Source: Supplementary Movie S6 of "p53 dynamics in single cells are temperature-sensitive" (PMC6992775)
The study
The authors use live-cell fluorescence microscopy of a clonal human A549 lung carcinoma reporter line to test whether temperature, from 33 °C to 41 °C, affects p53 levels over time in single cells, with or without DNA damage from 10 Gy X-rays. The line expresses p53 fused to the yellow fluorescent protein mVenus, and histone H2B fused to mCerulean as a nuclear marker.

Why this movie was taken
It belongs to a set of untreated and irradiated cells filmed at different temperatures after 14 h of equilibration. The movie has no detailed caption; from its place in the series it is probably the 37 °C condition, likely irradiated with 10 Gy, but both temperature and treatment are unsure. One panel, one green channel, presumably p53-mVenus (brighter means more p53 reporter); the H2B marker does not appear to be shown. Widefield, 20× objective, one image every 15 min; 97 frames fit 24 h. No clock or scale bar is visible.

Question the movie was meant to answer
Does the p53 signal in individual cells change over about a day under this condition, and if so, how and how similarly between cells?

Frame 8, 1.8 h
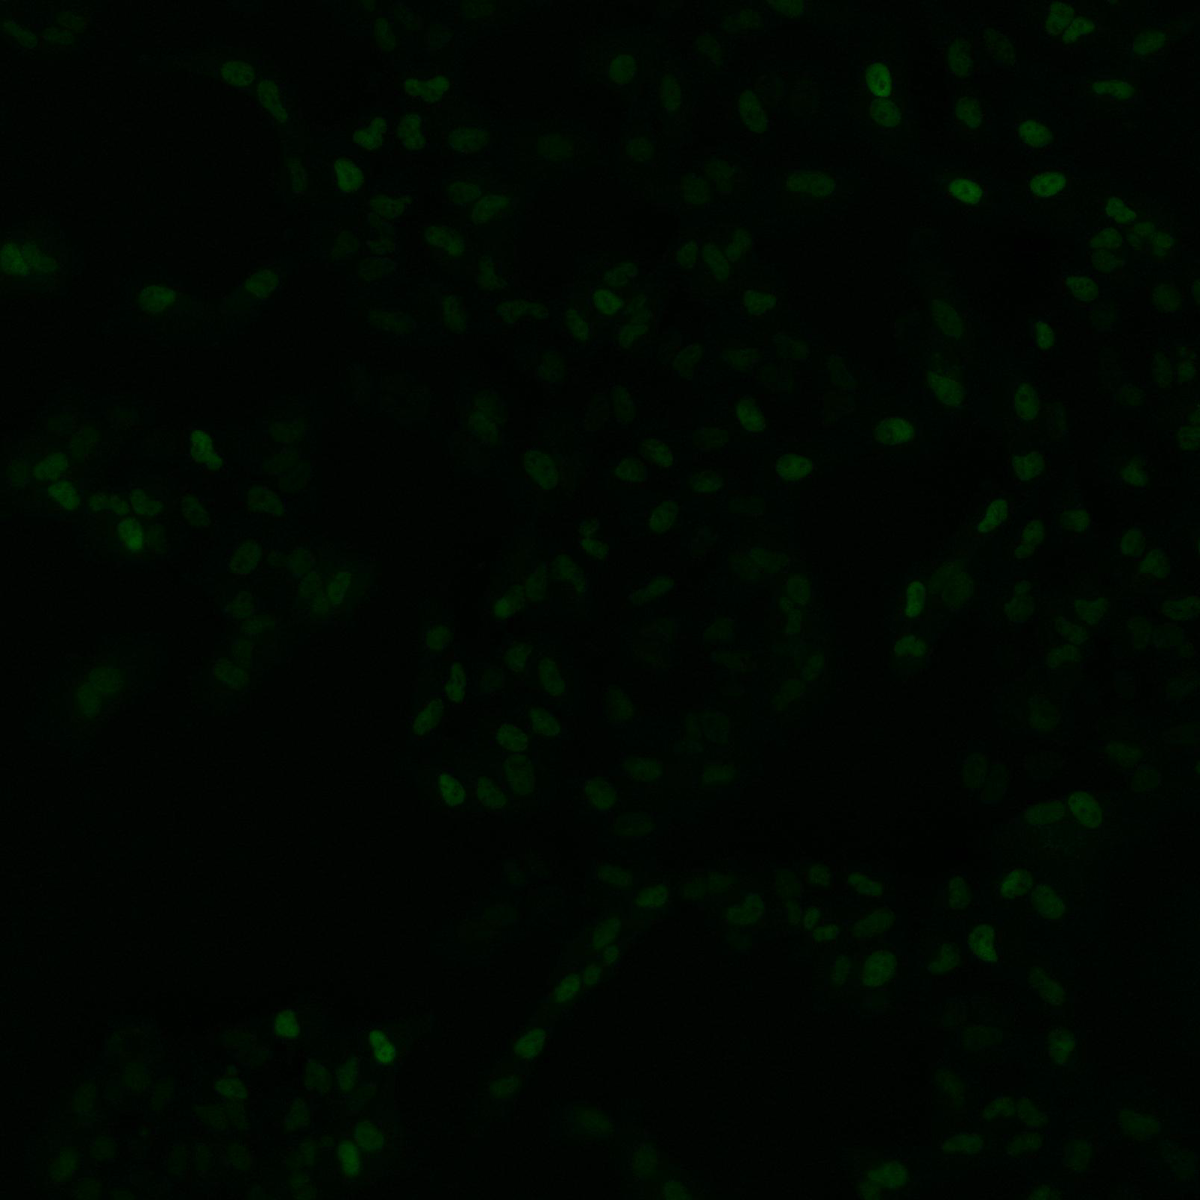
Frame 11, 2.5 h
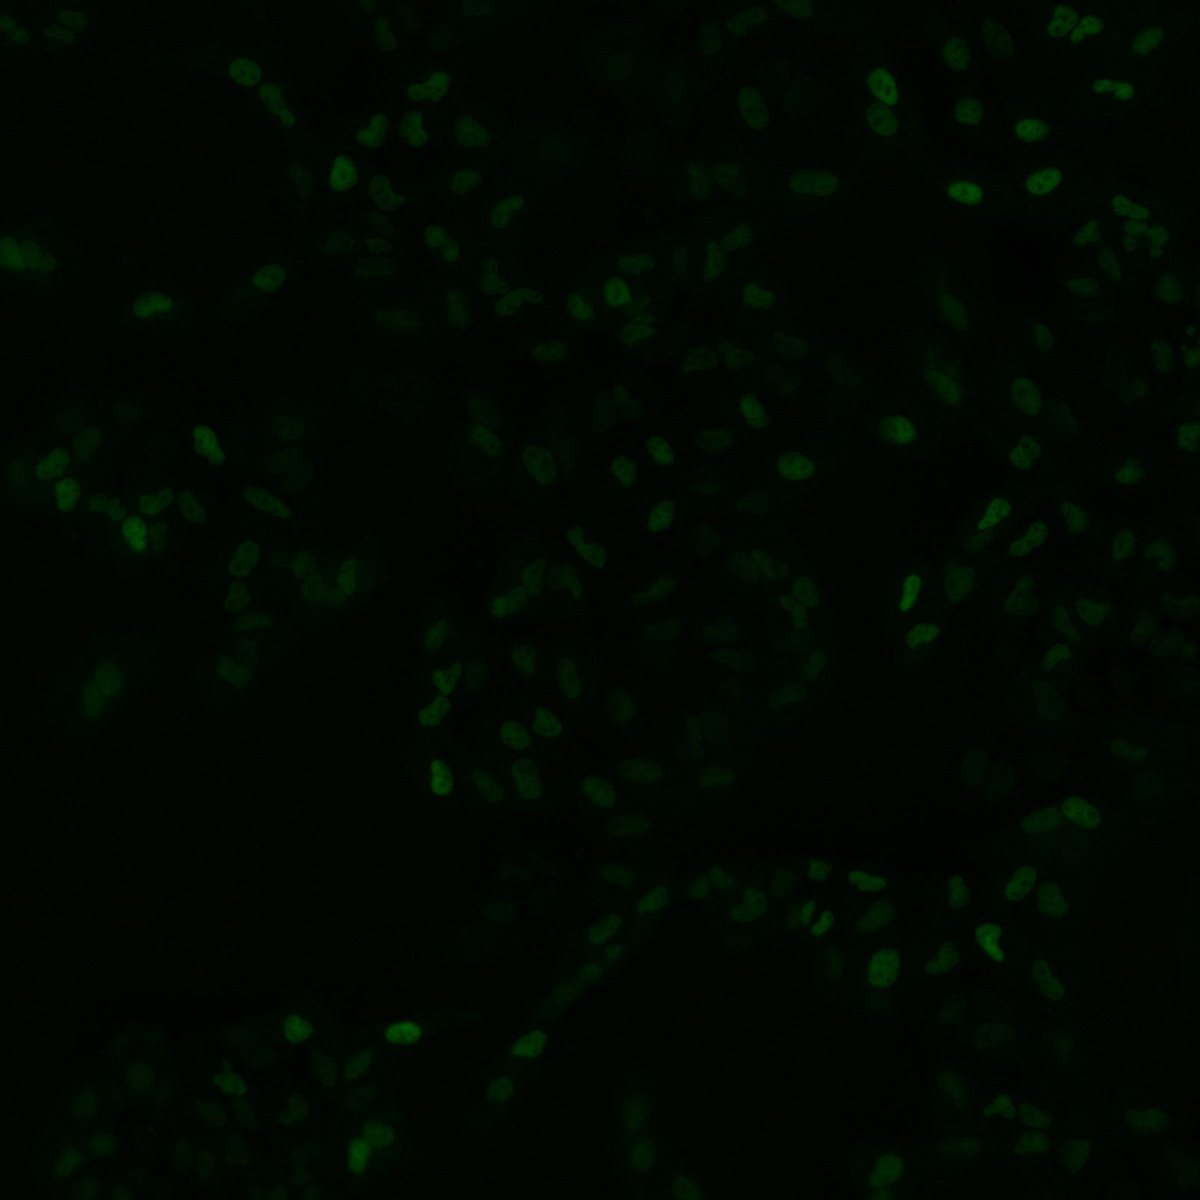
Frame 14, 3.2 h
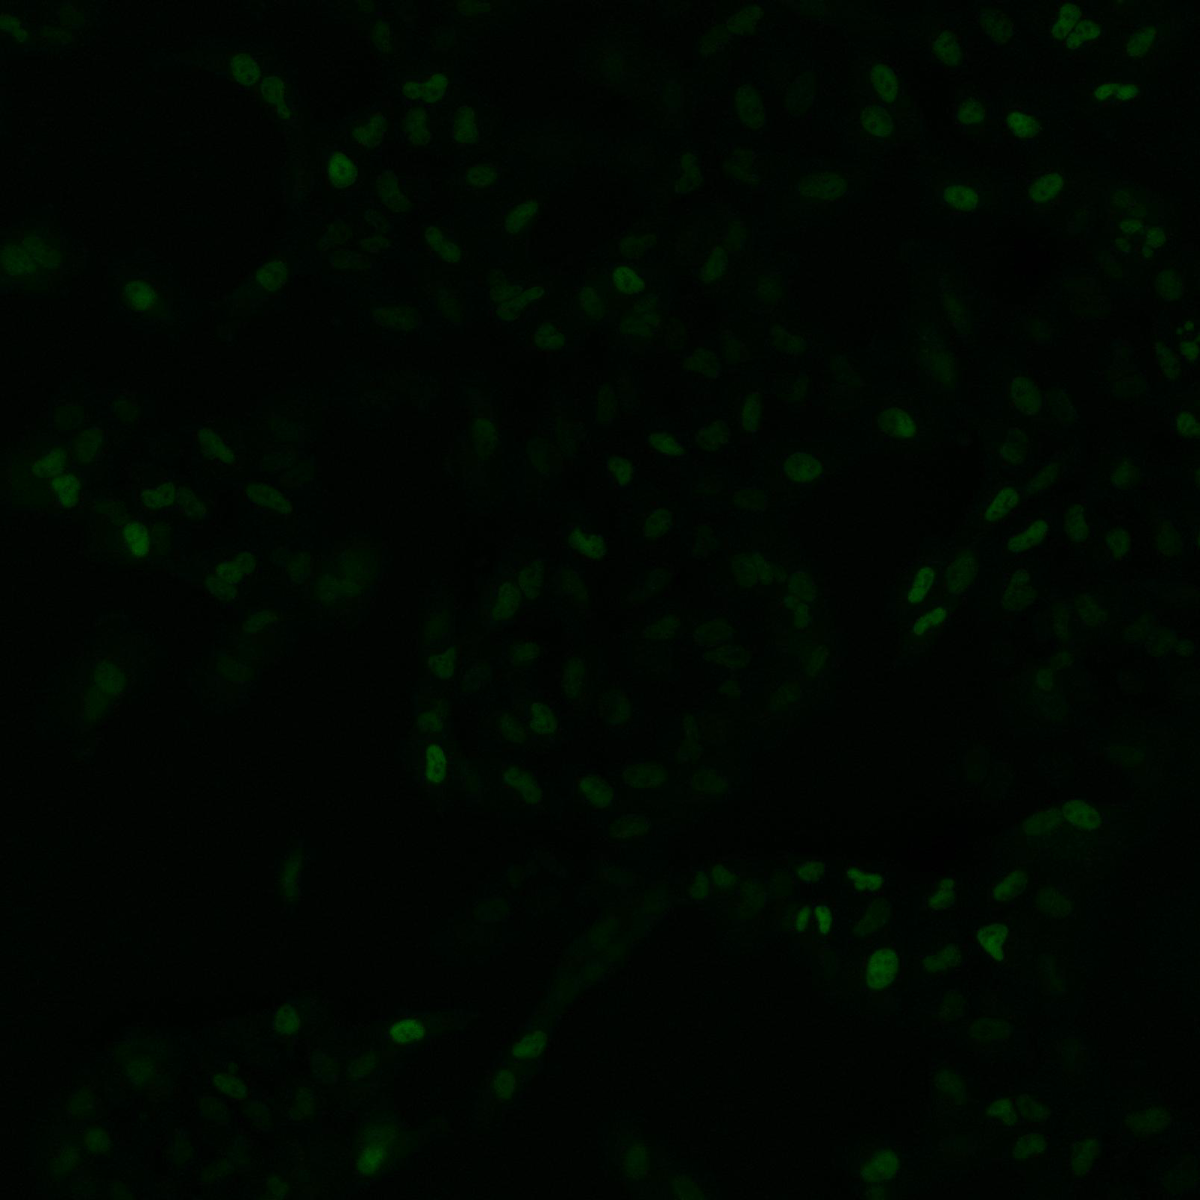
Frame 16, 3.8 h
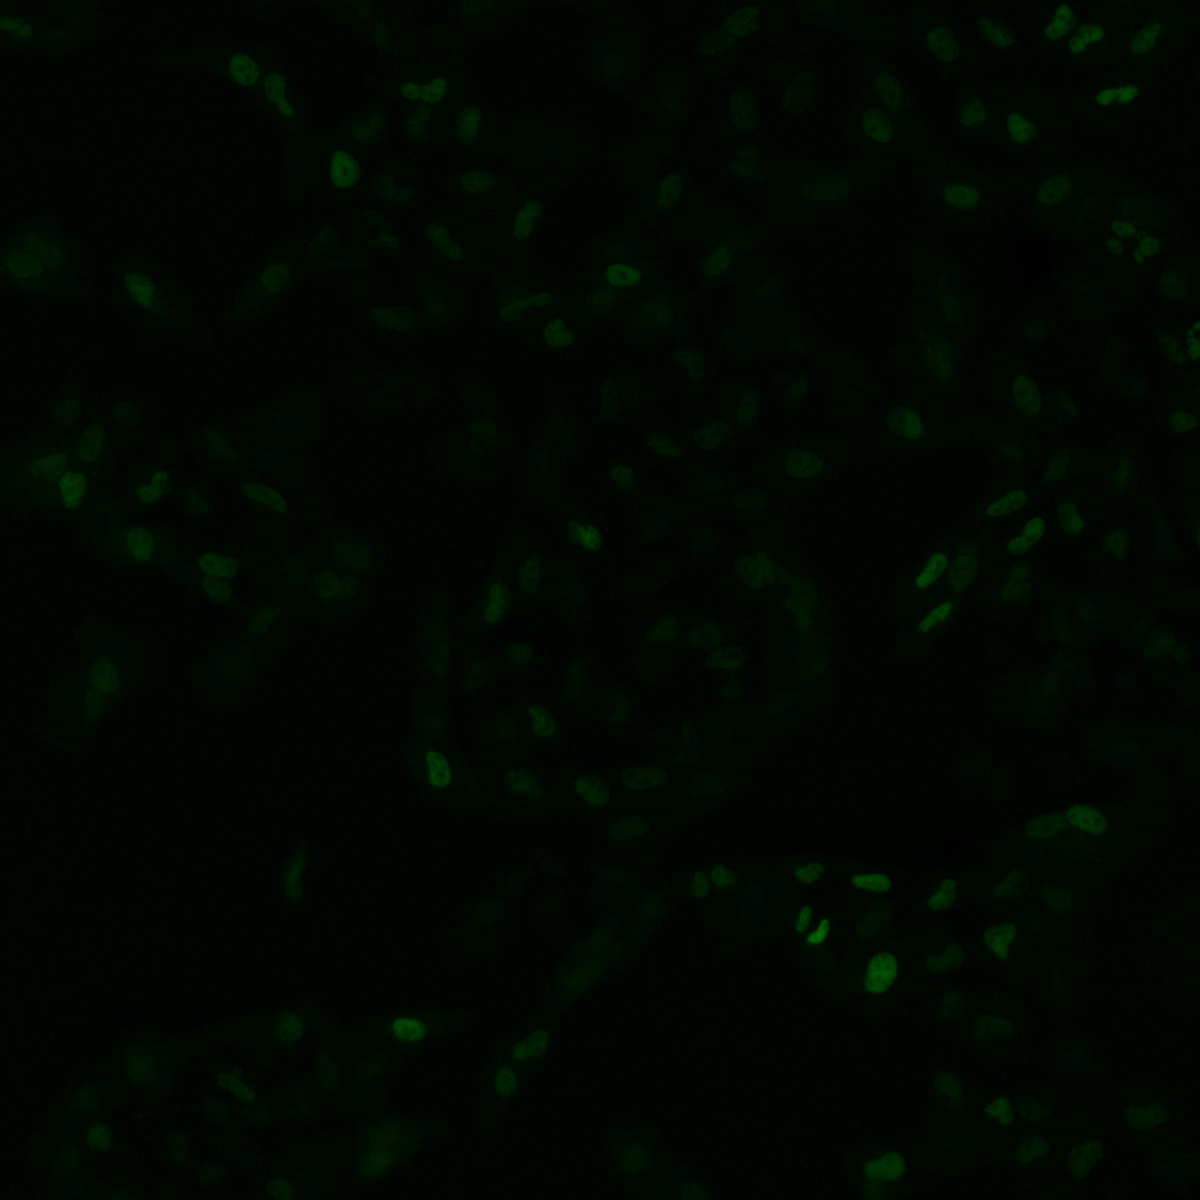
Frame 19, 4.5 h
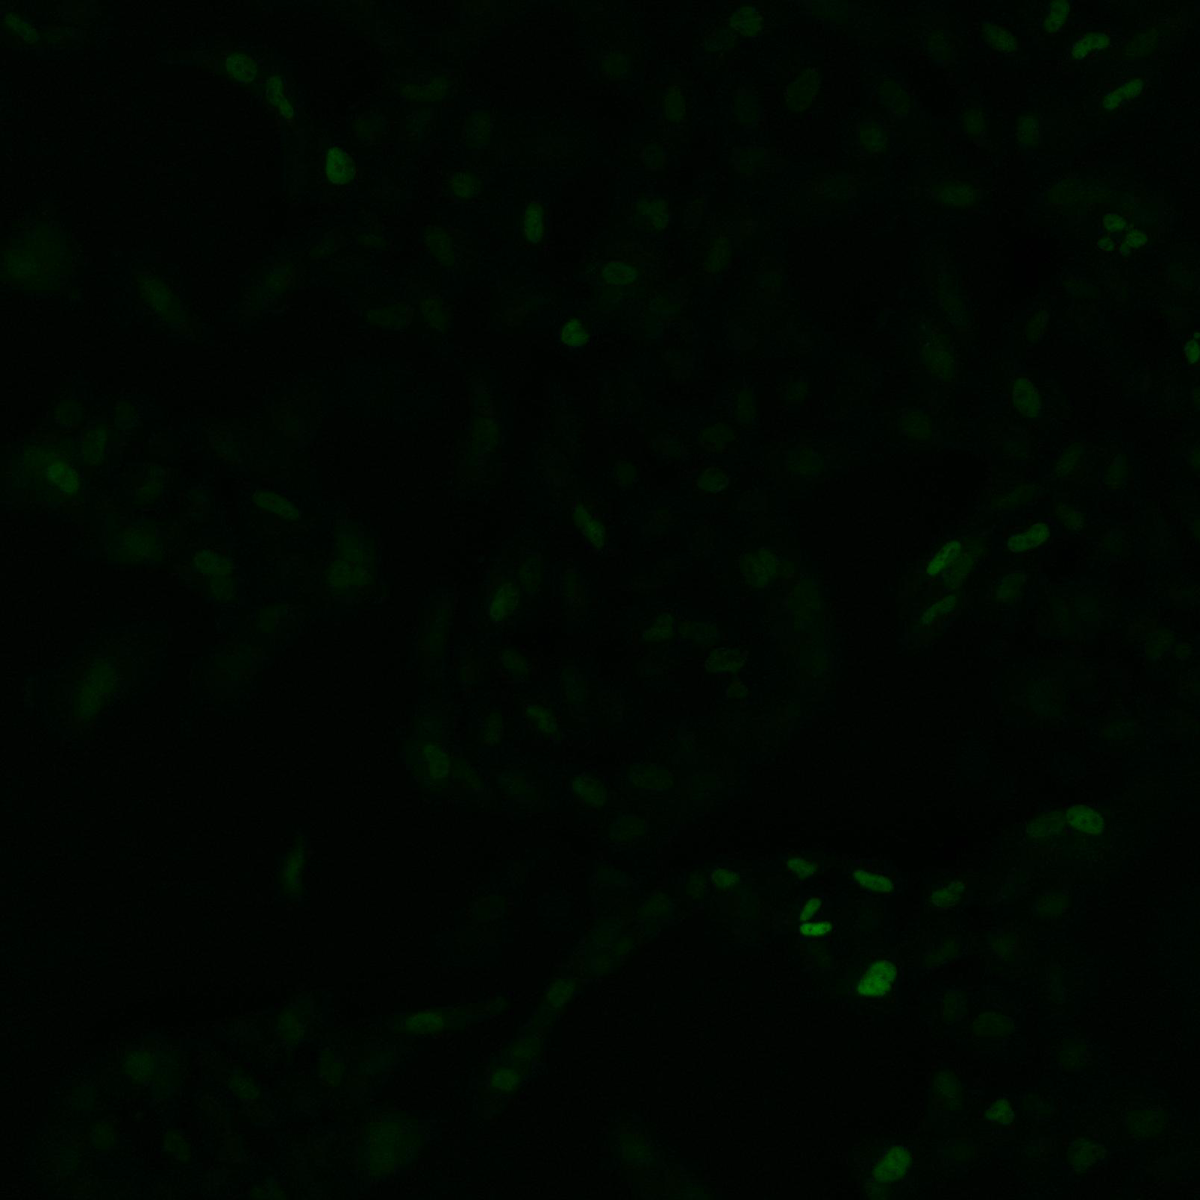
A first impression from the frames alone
A small pair of nuclei climbs through the population's first shared low, never pulses, and stays unequal for most of the day. Seen: one of two touching small nuclei keeps gaining p53-mVenus while nearly all others fall. It reaches its maximum near 7.8 h and stays high to 24 h. Its partner is dimmer for about 20 h although the two rotate and migrate as a unit, and the difference narrows only late. Established: intact p53-MDM2 feedback should force decline after damage. Inference: this could be sustained ATM or weak MDM2 induction in sister cells, or a binucleate cell. If binucleate, unequal p53 in one shared cytoplasm would be striking, because it would imply nucleus-local damage signalling or import. Compact nuclei also concentrate the reporter, so absolute level is uncertain.

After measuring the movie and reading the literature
Unequal neighbouring nuclei stay bright without p53 pulsing
In one movie of probably irradiated lung cancer cells, one pair of small adjacent nuclei kept a high p53 reporter signal all day, one up to about 2.8 times brighter than the other; the cause is untested, and bright adjacent pairs in two other movies suggest ordinary outlier cells.

What cannot be tested comes first: Movie S6 has one reporter channel, so neither the cause of this behaviour nor whether the pair is one cell or two can be decided.

Most nuclei brighten together, reach a shared maximum near 2.5 h and dim by 4 h, as the paper describes for 10 Gy at 37 C (Fig. 2C). One pair of small adjacent nuclei at the edge of the lower gap behaves differently. They are similar until about 2.25 h. One then keeps gaining reporter through the population's fall, stays on a plateau from about 7 to 12 h and declines slowly without a deep trough. Its partner settles at 40-60 units, with two weak humps. Their ratio grows from 1.4 at 2.5 h to 2.7-2.8 near 12.5 h and shrinks to 1.5 by 24 h. The first reader's observation is right, with two refinements: 7.8 h is the start of a plateau, and the inequality narrows steadily from about 13 h.

The signal is real. Sampled pixels are not saturated. The bright nucleus's integrated signal rises about 3.5-fold between 2.5 and 10.5 h at constant area, so compaction in the image plane cannot make it, although area did fall slightly before 2 h. Both nuclei keep smooth outlines and do not fragment.

Is it special? Probably not, on limited evidence. Two of five other movies show an adjacent sustained bright pair on inspection. In S5, probably unirradiated, it is near equal. In S8 it is unequal and narrowing, but its bright nucleus was bright from frame 1. An automated census finds at least one persistent bright peak in each of the six movies, but only one each in S2 and S7, which I did not view, and it splits some nuclei. The reporter is a cDNA under the EF1A promoter. Unusual reporter production or turnover in two neighbouring cells is therefore the economical guess, about 60%.

Against it, the S6 rise begins with the shared response, so damage may be involved. Joint movement and correlated fluctuations (+0.74) also fit a binucleate cell, though focus may add to them. Sustained ATM and weak MDM2 remain untested.

The paper reports heterogeneity but plots medians, quartiles and 20 traces; a thin edge in Supplementary Fig. 5F may hold such cells. The nearest outside result opened is unequal p21 between compartments of multinucleated RPE1 cells (PMC8035210). What remains new is one p53-reporter example.

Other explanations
1. Damage-specific cause, such as sustained ATM or weak MDM2, in two neighbouring cells (about 15%). For: the rise begins with the shared response. Against: a sustained pair also in S5, probably unirradiated. Untested.
2. Dying, stressed or loosely attached pair (about 15%). For: small nuclei at the colony edge; fragmented bright bodies exist elsewhere in S6. Against: smooth outlines, dark nucleolus-like spots, no fragmentation to 24 h, normal migration.
3. Binucleate cell with nucleus-local p53 control (about 8%). For: constant spacing, joint turning, correlated fluctuations. Against: up to 2.8-fold inequality in one cytoplasm would need persistent local import or degradation; neighbouring cells also move together. Not excluded.
4. Compaction or rounding only (about 1%). Against: integrated signal rises 3.5-fold at constant area from 2.5 to 10.5 h. Height was not measured.
5. Tracking, saturation or display artefact (about 1%). Against: visible in raw crops, unsaturated. My first automated tracks swapped nuclei after 12.5 h and were discarded.

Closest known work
Nearest outside paper opened: PMC8035210 (passages): in multinucleated RPE1 cells p21 accumulates at different rates and amounts in different compartments (n = 3 cells). Same: unequal protein between adjacent nuclei. Different: p21, after mitotic error, known to be one cell. Source PMC6992775 (opened): same reporter, population heterogeneity, no such pair described in what I read. Left as new: only one p53-reporter example of a sustained unequal adjacent pair at probably 37 C and 10 Gy. Listings only, not opened: PMC13486072 (variation in repair foci between sister nuclei of binucleated cells after photons); PMC6458166 (model, heterogeneity sets the fraction of oscillating cells); PMC10673849, PMC11965341, PMC3906995 (variability of p53 dynamics). From memory, not tested: older MCF7 work with non-oscillating cells and sister cells losing phase.

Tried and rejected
Automated pair tracks after about 12.5 h in checks merged or lost a nucleus (their jumps in ratio are false) and were replaced by hand-seeded watershed in a check. The pair part of a check used a wrong crop offset and is void; its census is used with the limits stated. A check crashed; a check returned nothing. S8 segmentation at frames 25 and 49 in a check failed; S8 rests on images and on frames 1, 73 and 97 (core ratio 3.8, 2.0, 1.7), where the dim object is lobed and may be more than one nucleus. Compaction and saturation as sole cause were tested and rejected.

